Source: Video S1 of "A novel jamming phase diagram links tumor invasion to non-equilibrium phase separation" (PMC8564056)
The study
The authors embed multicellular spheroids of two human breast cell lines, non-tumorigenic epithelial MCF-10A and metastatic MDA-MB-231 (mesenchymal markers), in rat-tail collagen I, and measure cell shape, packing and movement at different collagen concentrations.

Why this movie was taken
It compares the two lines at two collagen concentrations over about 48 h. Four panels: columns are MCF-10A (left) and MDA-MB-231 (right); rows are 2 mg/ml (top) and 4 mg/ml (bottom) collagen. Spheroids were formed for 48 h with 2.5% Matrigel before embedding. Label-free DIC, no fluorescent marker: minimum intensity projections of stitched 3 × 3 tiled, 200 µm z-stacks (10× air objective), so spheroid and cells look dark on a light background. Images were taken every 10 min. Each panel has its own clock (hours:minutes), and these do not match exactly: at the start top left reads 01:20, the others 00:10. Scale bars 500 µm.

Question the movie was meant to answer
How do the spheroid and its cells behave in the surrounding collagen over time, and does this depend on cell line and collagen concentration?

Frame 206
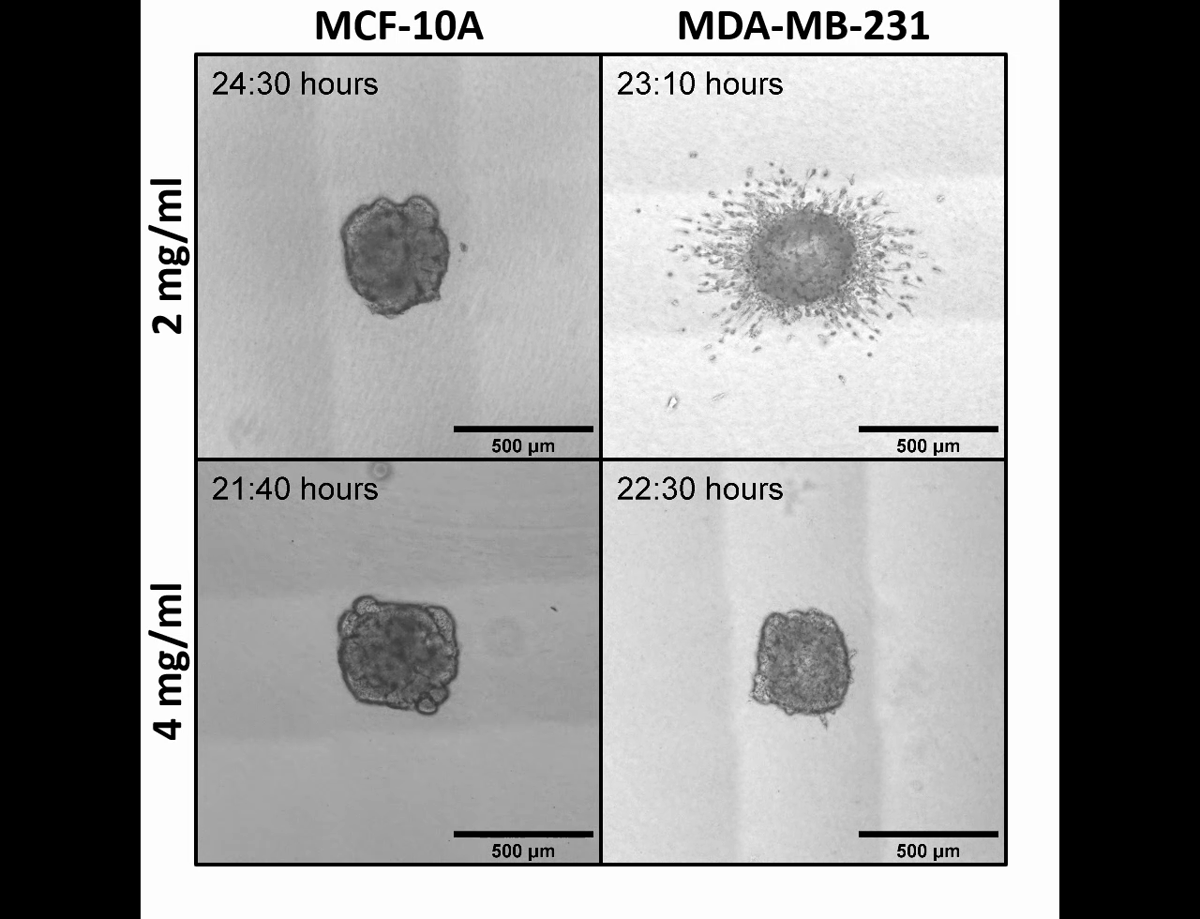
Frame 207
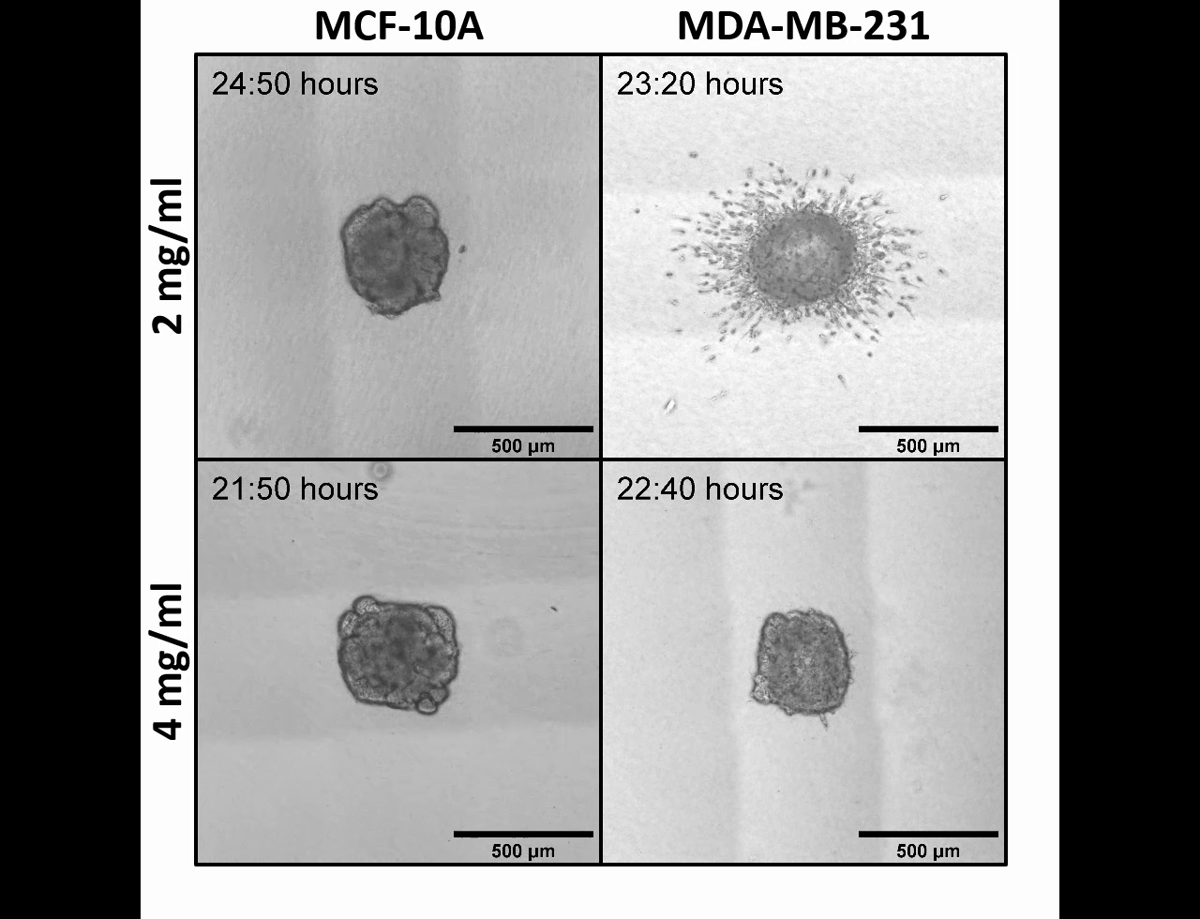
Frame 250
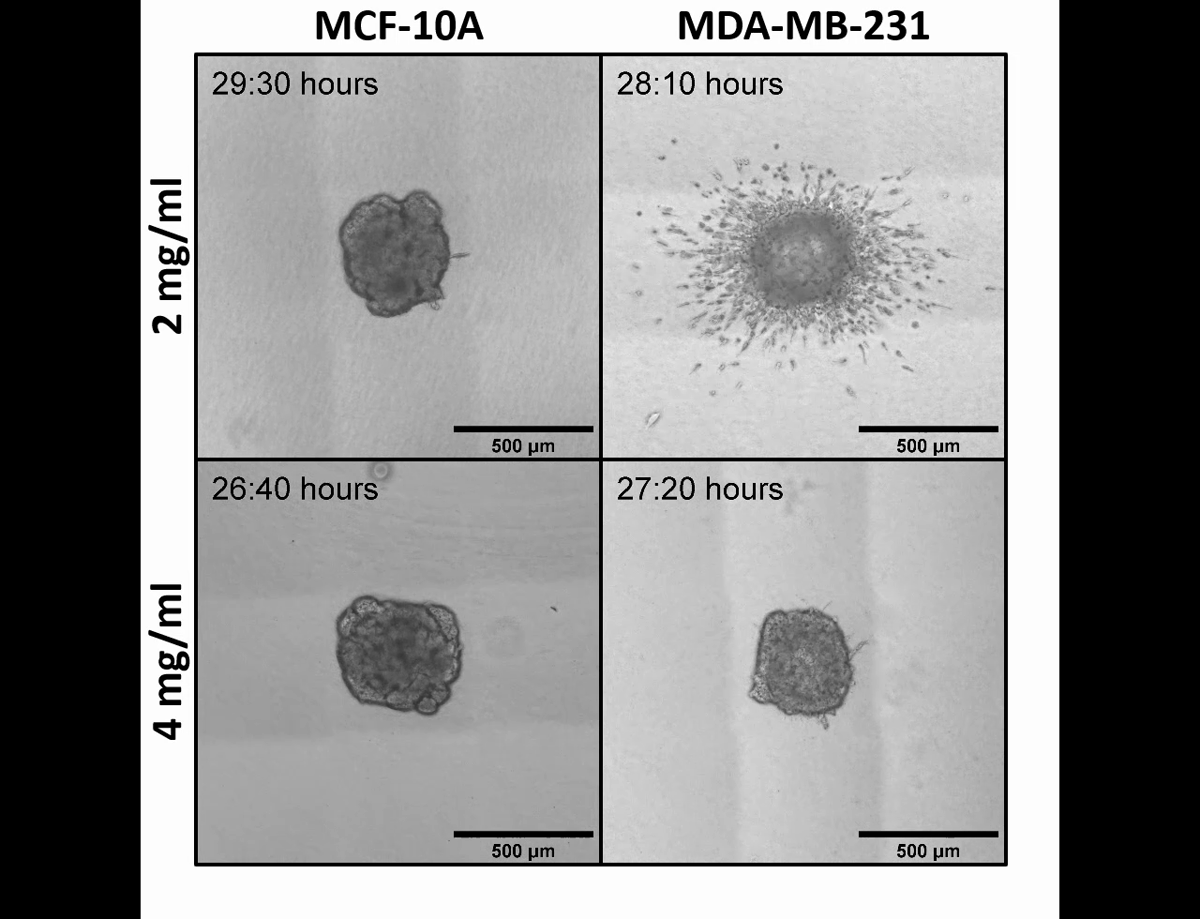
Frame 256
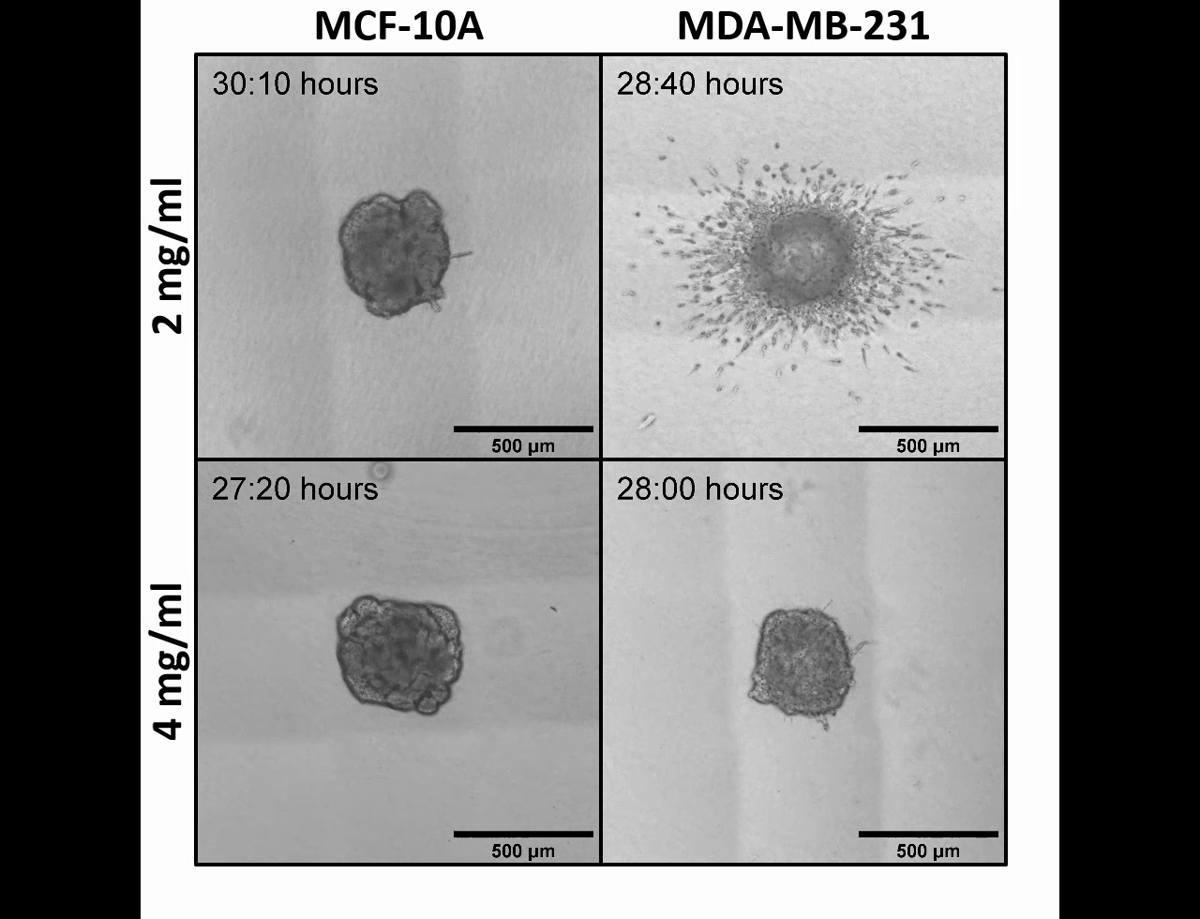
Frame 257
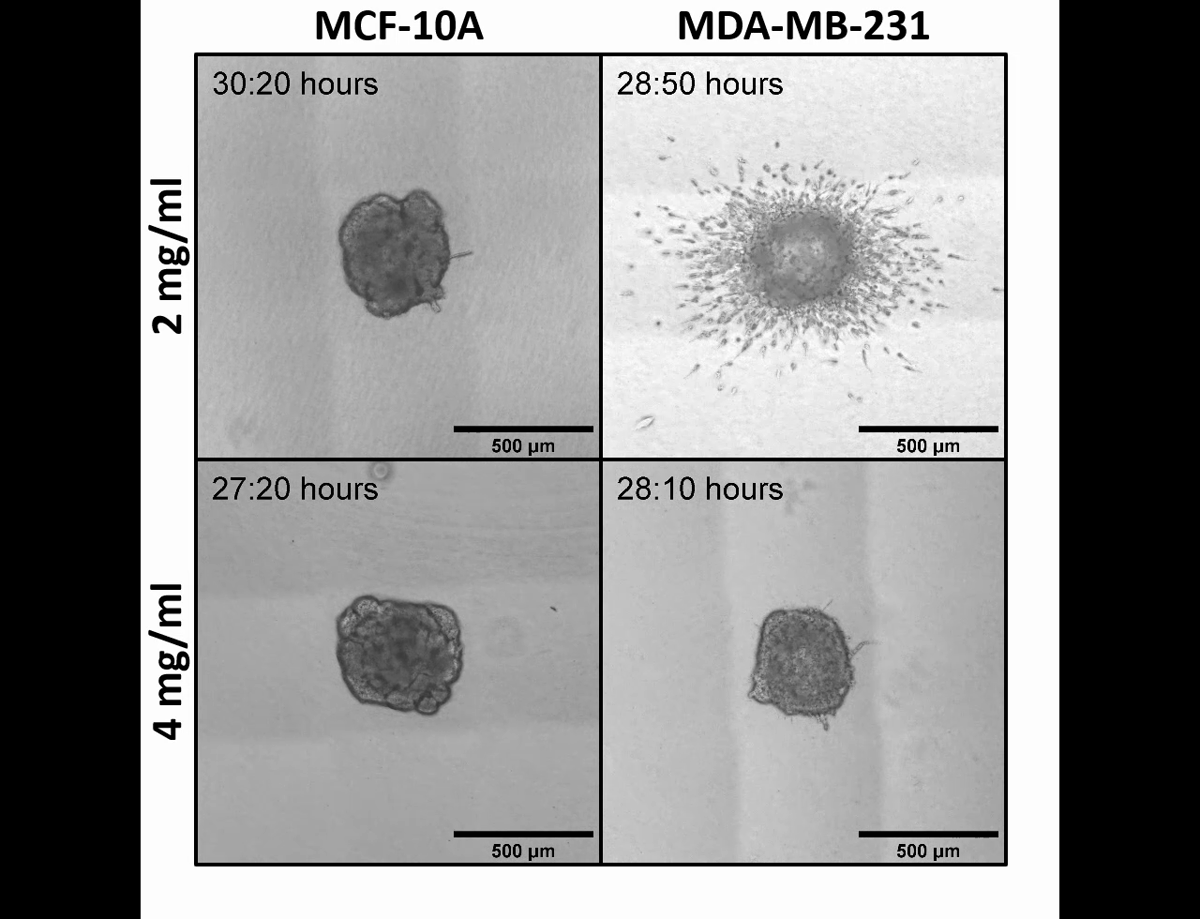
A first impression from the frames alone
Core of the dispersing spheroid becomes a pale centre inside a darker ring. Seen: from about 21–24 h the core is no longer uniformly dark. A pale centre sits inside a darker annulus, and this persists to 48:00, often off-centre late on. The notes put the paler core down to panel brightening, but the pattern remains across frames with different background levels (30:50, 35:00, 41:00, 45:00), and uniform brightening would not create a ring. MCF-10A centres stay dark; the 4 mg/ml MDA-MB-231 centre pales only mildly. Inference: the middle may be thinning, flattening or hollowing as cells leave, while departing cells crowd just outside it. 'The core has not shrunk' may therefore be true of its outline but not of its content.

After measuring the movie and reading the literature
Pale spheroid centre is the known hollow core
The MDA-MB-231 spheroid in soft collagen has a pale middle inside a darker ring in every frame measured, from the first frame on, and the most likely reason is the cell-free, matrix-filled core that the authors themselves report for this kind of spheroid.

What cannot be tested comes first: the movie is a minimum projection without nuclear label, with one spheroid per condition, so the number of cells in the core is unknown. The cause below is inferred.

MDA-MB-231 cells form compact spheroids only with added Matrigel, and in this study that leaves a shell of cells around a cell-free, matrix-filled core. The pale centre is best read as that core.

The ring is real. With a strict test it is present in 110 of 110 sampled frames of the 2 mg/ml MDA-MB-231 spheroid and in none of 220 frames of the two MCF-10A spheroids. It does not follow panel brightness (r = 0.07), so the first reader was right to reject brightening. The onset was wrong: contrast is 0.068 at frame 1. It rises to 0.139 by frame 337, including a step after about 24 h that fits the reader's impression, and falls to 0.107.

The 4 mg/ml MDA-MB-231 spheroid cuts both ways. It gains contrast (0.030 to 0.096) with little escape, mainly because its ring darkens, which argues against departing cells as the general cause. But it passes the test in 0 of its first 20 sampled frames and 77 of 110 overall, so a matrix core by itself does not guarantee a clear ring at the start.

Some paling of the centre is also real at 2 mg/ml: about 0.04 of background. The first 0.025 comes while the core is still sharp; the 4 mg/ml centre gains a similar 0.021 at the same stage and later loses most of it. The last 0.018 at 2 mg/ml coincides with loss of core texture (0.039 to 0.013) and visible blur from about frame 376. A thinning core and poor focus cannot be separated there. Loss of texture alone does not make a ring: it about halves in both MCF-10A spheroids.

The paper's counts, from other spheroids and read by eye, rise from about 2,100 to 3,600 total cells at 2 mg/ml, with about 390 single. The collective as a whole was not drained, though this says nothing about radius. Stills are mixed: a pale DIC centre in the 2 mg/ml inset of Fig 4A, not clear in Fig 3G, and a fairly filled section in Fig S7A.

The source paper already reports the hollow shell with histology. A later paper with the same protocol describes voids left after three days at 4 mg/ml, so emptying can happen elsewhere. What is left as new is a small, unexplained time trend in one spheroid per condition.

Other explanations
1. Core emptied by departing cells. For: centre pales by about 0.04 at 2 mg/ml, and the first +0.025 (frames 1-50 to 101-150) comes while core texture is unchanged (0.0386 to 0.0387), so blur does not explain that part. Against: ring precedes escape; the 4 mg/ml spheroid with little escape shows a similar early centre gain (0.595 to 0.616) and equal total contrast gain (+0.066; +0.071 at 2 mg/ml to its peak, +0.039 to the end). In Fig S7B (other spheroids, read by eye) total cells rise from about 2,100 to 3,600 with about 390 single; this does not give counts by radius. Main cause 12%; contributes 35%.
2. Focus or refraction. For: 2 mg/ml centre paling correlates with texture loss (r = -0.71), its last +0.018 coincides with it, and the outline becomes wider than the 200 µm stack is deep. Against: ring present while sharp; texture also about halves in both MCF-10A spheroids with no ring. Sole cause 7%; shapes the late look 60%.
3. Panel brightening or tile shading: r = 0.07 with background. 1%.
4. Central death: not tested; histology shows matrix at the end of formation, which does not exclude later death. 5%.

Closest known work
PMC8564056 (source, opened) is nearest: hollow, matrix-filled core in the same spheroid type, by nuclei and histology. Left over: only the time course of the DIC ring, in one spheroid per condition.
PMC9984376 (opened passages): same Matrigel protocol and lines; after 3 days MDA-MB-231 at 4 mg/ml were no longer intact and left voids, at 1 mg/ml partly intact. Real emptying by migration, at another density and time; no DIC ring in passages read.
PMC13768457 (opened passages): cells leave the core and form a halo when invasion matrix is absent; no hollow core in passages read.
PMC5707024 (opened passages): MDA-MB-231 with Geltrex; necrotic or quiescent areas suggested.
PMC12950161 (opened passages): compression and invasion; no hollow core found.

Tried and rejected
A check lost the 4 mg/ml MDA panel when its mask jumped to a tile band; discarded for that panel. A check gave no output and a check failed on the blank end frames. A check recentred each panel; its sector test took the darkest of several radii and so passed MCF-10A too, and was replaced by a fixed-radius test in a check. Rejected: panel brightening, tile shading, first appearance at 21-24 h. Withdrawn after the strict test: my statement that the ring is clear from frame 1 in both collagen densities; it is so only at 2 mg/ml. Six searches found no time course of such a DIC ring.

